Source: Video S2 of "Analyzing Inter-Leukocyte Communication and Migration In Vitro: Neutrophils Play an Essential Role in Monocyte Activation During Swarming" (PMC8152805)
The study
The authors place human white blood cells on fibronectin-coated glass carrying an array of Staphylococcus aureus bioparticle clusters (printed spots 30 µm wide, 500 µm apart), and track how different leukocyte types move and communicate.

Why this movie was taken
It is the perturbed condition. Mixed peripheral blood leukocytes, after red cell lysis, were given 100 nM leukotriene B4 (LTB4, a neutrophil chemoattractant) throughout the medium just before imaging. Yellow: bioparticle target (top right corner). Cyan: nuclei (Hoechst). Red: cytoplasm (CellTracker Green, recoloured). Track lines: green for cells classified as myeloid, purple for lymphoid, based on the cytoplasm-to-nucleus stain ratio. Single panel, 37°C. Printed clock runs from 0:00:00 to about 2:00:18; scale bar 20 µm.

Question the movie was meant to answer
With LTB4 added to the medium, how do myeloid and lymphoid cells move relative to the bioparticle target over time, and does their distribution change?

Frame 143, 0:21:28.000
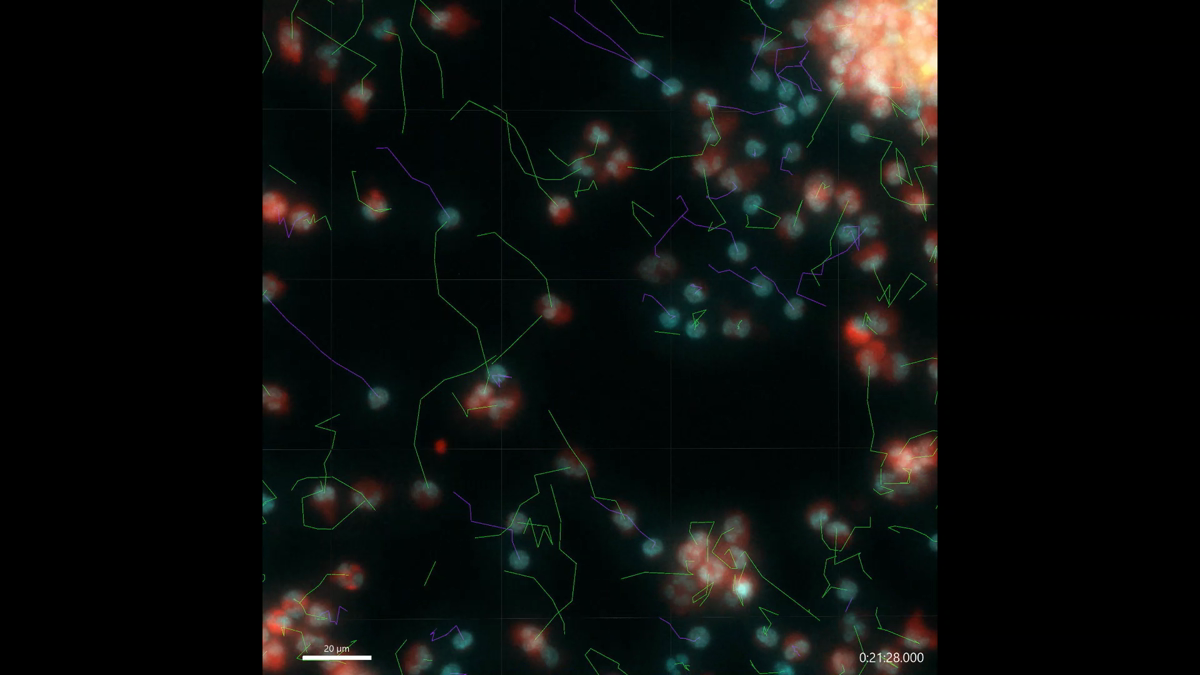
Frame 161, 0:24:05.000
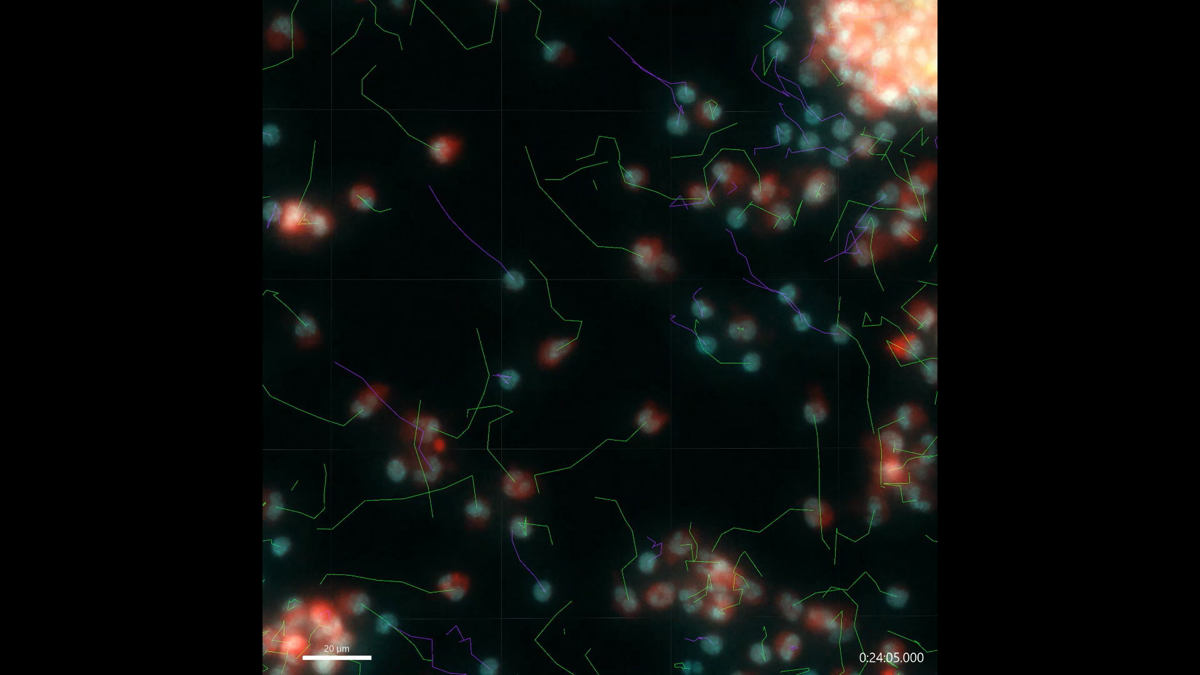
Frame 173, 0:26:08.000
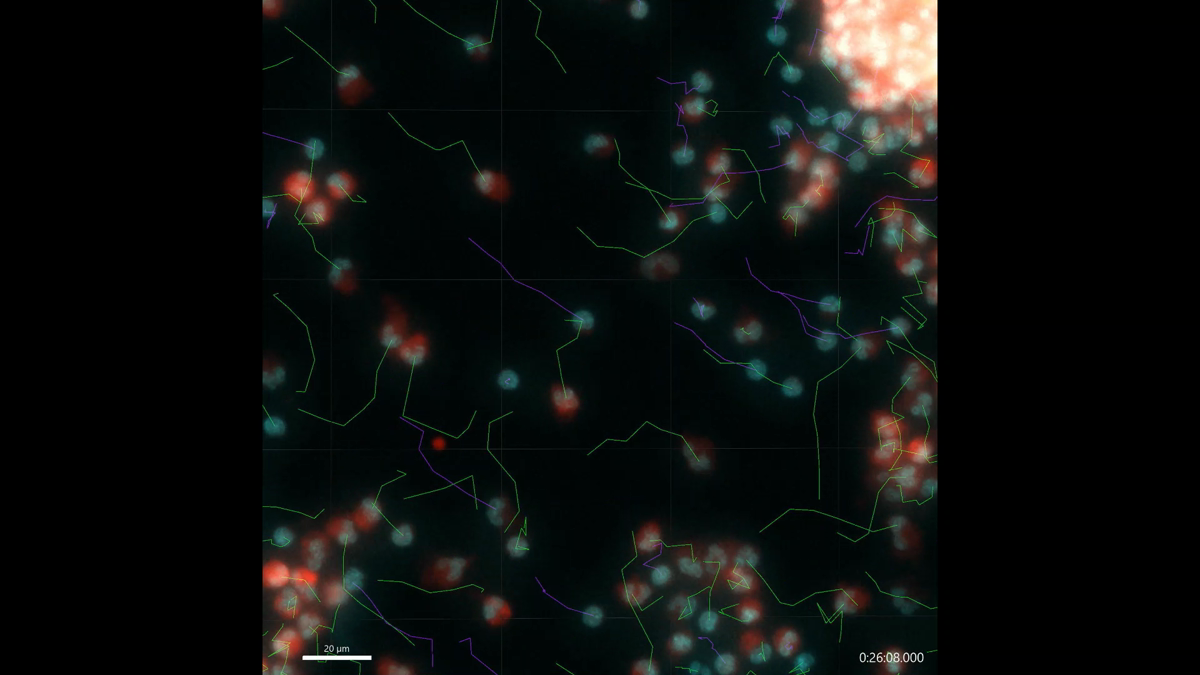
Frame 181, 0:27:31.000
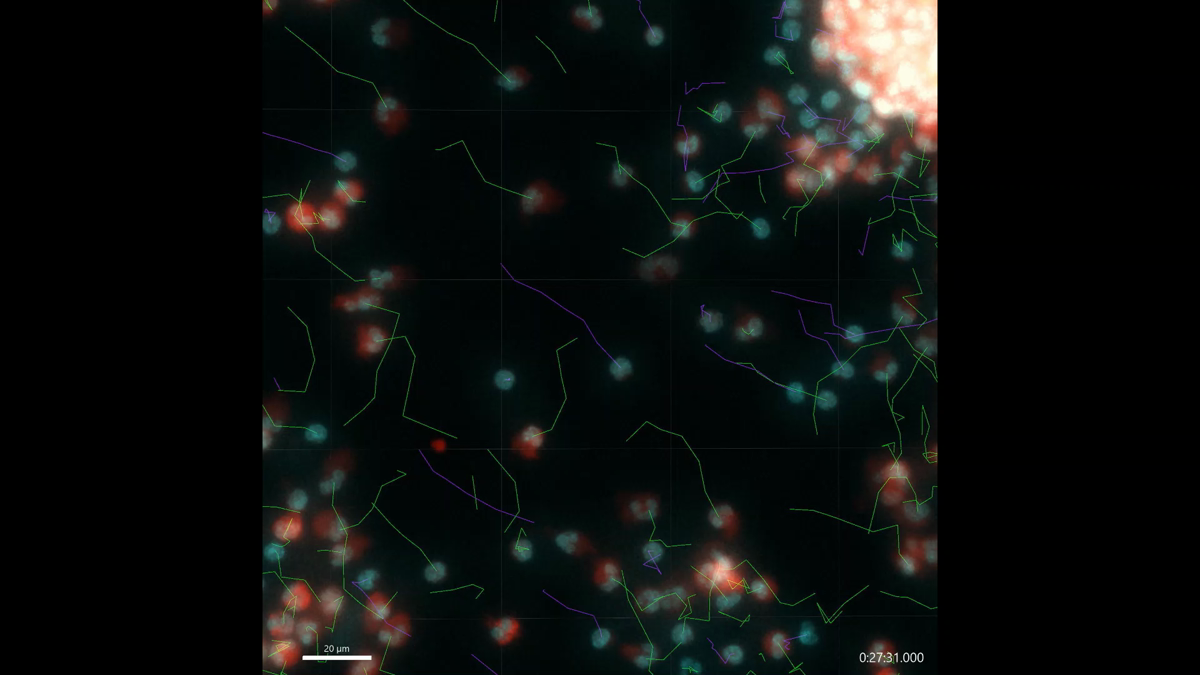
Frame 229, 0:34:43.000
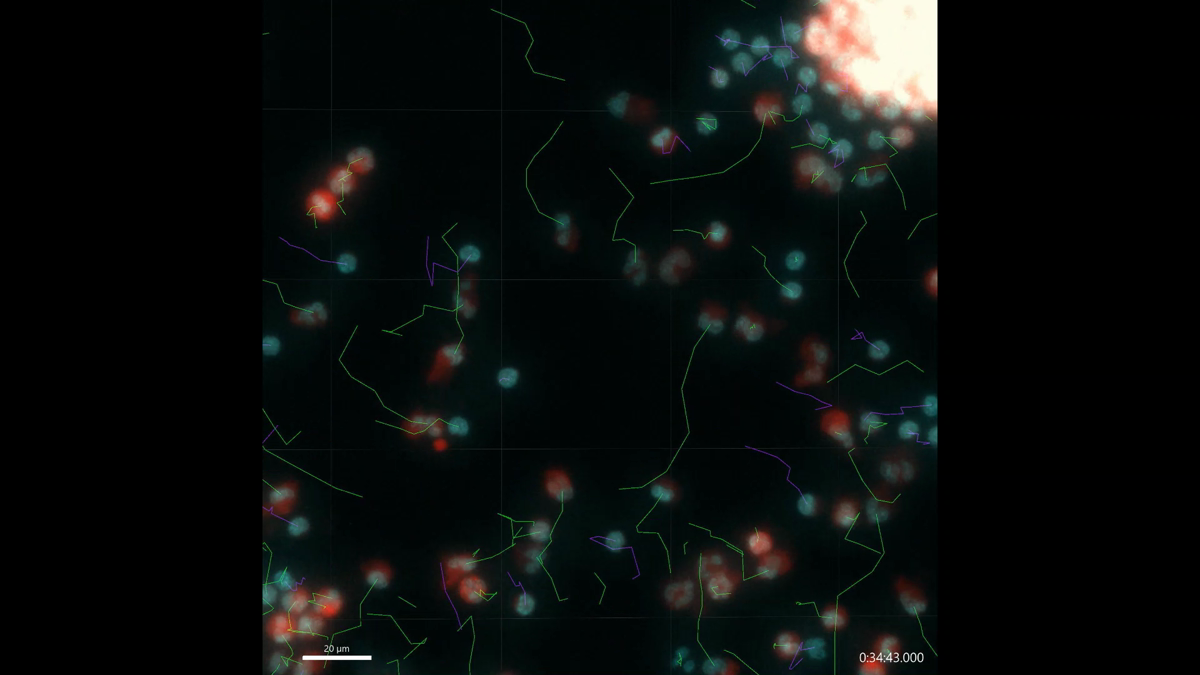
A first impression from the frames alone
One dim, large-nucleus cell creeps steadily to the swarm for about an hour, roughly ten times slower than the other myeloid cells. A pale cell with a broad, indented or bilobed nucleus and faint CellTracker appears in successive frames at gradually shifting positions. It hardly moves from about 0:19 to 0:35. It then advances almost straight toward the swarm and reaches the satellite clump at about 1:11-1:18. By the scale bar it covers very roughly 40 µm by 1:08, under 1 µm/min, against about 7 µm/min for the wandering myeloid cells. It carries little or no track line, so the track-based averages probably miss it. Its size, nuclear shape, slow speed and persistence suggest a spread monocyte rather than a neutrophil. If so, the myeloid class hides a second, slow and well-directed recruit. It moves at an angle to the lymphoid drift, up toward the target, so flow does not explain it. Its final entry cannot be followed.

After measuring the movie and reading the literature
One flattened, possible monocyte creeps to a swarm
One unusually flat white blood cell, possibly a monocyte, stood still for about ten minutes and then crept almost straight toward a growing swarm at about 1 µm per minute, but other slow cells in the same movie show no clear pull toward the swarm, and slow monocyte recruitment is already reported by the authors.

One white blood cell, larger and paler than its neighbours, does creep to the swarm in this movie. The same cleft nucleus links across all 77 distinct images from frame 131 to 457, then by eye to about frame 537, where it meets the swarm edge at roughly 1:24-1:27. It stood still for about ten minutes, then moved 37 µm in 39 minutes, 0.94 µm/min, 11° off the target direction. A stationary nucleus nearby moved 3 µm, so drift does not explain it. Other myeloid-like tracks had a median step speed near 6 µm/min.

The cell is not weakly stained. Its total cytoplasmic dye equals the myeloid median while its nuclear area is almost twice the median: it is spread flat. Earlier, at frames 41-83, a cell on this spot enlarged its nucleus from 32 to 50 µm² as it dimmed by half. Bright neutrophils then cover it, so that this is the same cell is inferred.

The wider claim, a second slow and well-directed class, did not pass its test. Of slow myeloid-like windows, 19 of 70 here point toward the target and 12 away, where about 18 each is chance; in Video 1, 12 of 62 point toward and 22 away. Of four dim flat cells checked by eye across both movies, two approached and two multilobed ones stayed put. Another slow cell moved 55° off target. This cell was also picked because it approached. I therefore put guided movement at about 50%, and monocyte identity, which rests on nuclear shape and pace without any marker, at about 65%.

Labelled cells make the reading plausible. In Video 5, 6 of 36 moving 39-minute windows, from six monocyte tracks, show the same slow straight approach and none the reverse; in Video 4, monocytes alone, 2 of 130 go in and 3 out. Labelled neutrophils give such windows too, 17 of 104, so pace alone does not name the cell.

The source paper already plots this behaviour: monocytes are slower than neutrophils but straighter and more radial when neutrophils are present (Fig 3), arrive late in mouse skin (Fig 4) and spread in response to swarming-neutrophil vesicles (Fig 6). Its mixed-blood figures show only myeloid and lymphoid classes. What remains is one candidate monocyte in unsorted blood with added LTB4; its guidance and any role of LTB4 are untested. Interest is low.

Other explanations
1. Flattened neutrophil or eosinophil, guided or not (about 30%). For: two other dim flat cells, clearly three- or four-lobed, stay at (710,575) here and (925,379) in Video 1 for tens of minutes; so of 4 dim flat cells checked by eye, 2 approached and 2 did not. Labelled neutrophils in Video 5 also give slow straight inward windows, 17 of 104, with possible swaps. Against: smooth cleft rather than separate lobes.
2. Undirected persistent crawling, either cell type (about 45%). For: n=1 chosen after the fact; no clear inward bias among slow cells; a second slow myeloid cell moved 26 µm at 55° off target, 101 to 88 µm. Against: straightness 0.85 and inward movement in all 4 eight-minute windows after frame 203; Video 5 against Video 4.
3. Flow, stage drift or passive carriage (under 5%): the nearby nucleus barely moved, and purple tracks run down and right while this cell runs up and right.
4. Several cells read as one (under 3% for frames 131-457): 77 of 77 images linked with small steps.
5. Focus or display effect (under 5%): its own nuclear edge and cleft and neighbouring nuclei are sharp.

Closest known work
PMC8152805 (source, opened) is nearest: slow, neutrophil-dependent monocyte recruitment to the same targets, with labelled monocytes at 1:1 with neutrophils. Left as new: one unlabelled candidate in natural blood proportions with LTB4 added.
PMC3355119 (opened in part): human monocytes crawling directionally to a CCL2 pipette; no swarm or neutrophils.
PMC9038224 (opened, keyword passages only): neutrophil swarming review; the passages returned did not describe this.
PMC7804120 and PMC8298094 (search listing only, not opened): neutrophil swarming; nothing on slow monocytes in the openings shown.

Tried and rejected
A slow, well-directed myeloid class: not supported, 19 of 70 slow windows toward and 12 away in Video 2; 12 of 62 toward and 22 away in Video 1. 'Weak CellTracker': rejected. 'Little or no track line': only partly true. Automatic tracking found this cell unprompted, but several other 'large' tracks were swaps, clusters or printed text, so no population rate is given. The first Video 5 denominator (56) held false spots at zero motion; recounted without them as 36 windows from 18 tracks. Script failures at checks were rewritten and rerun.

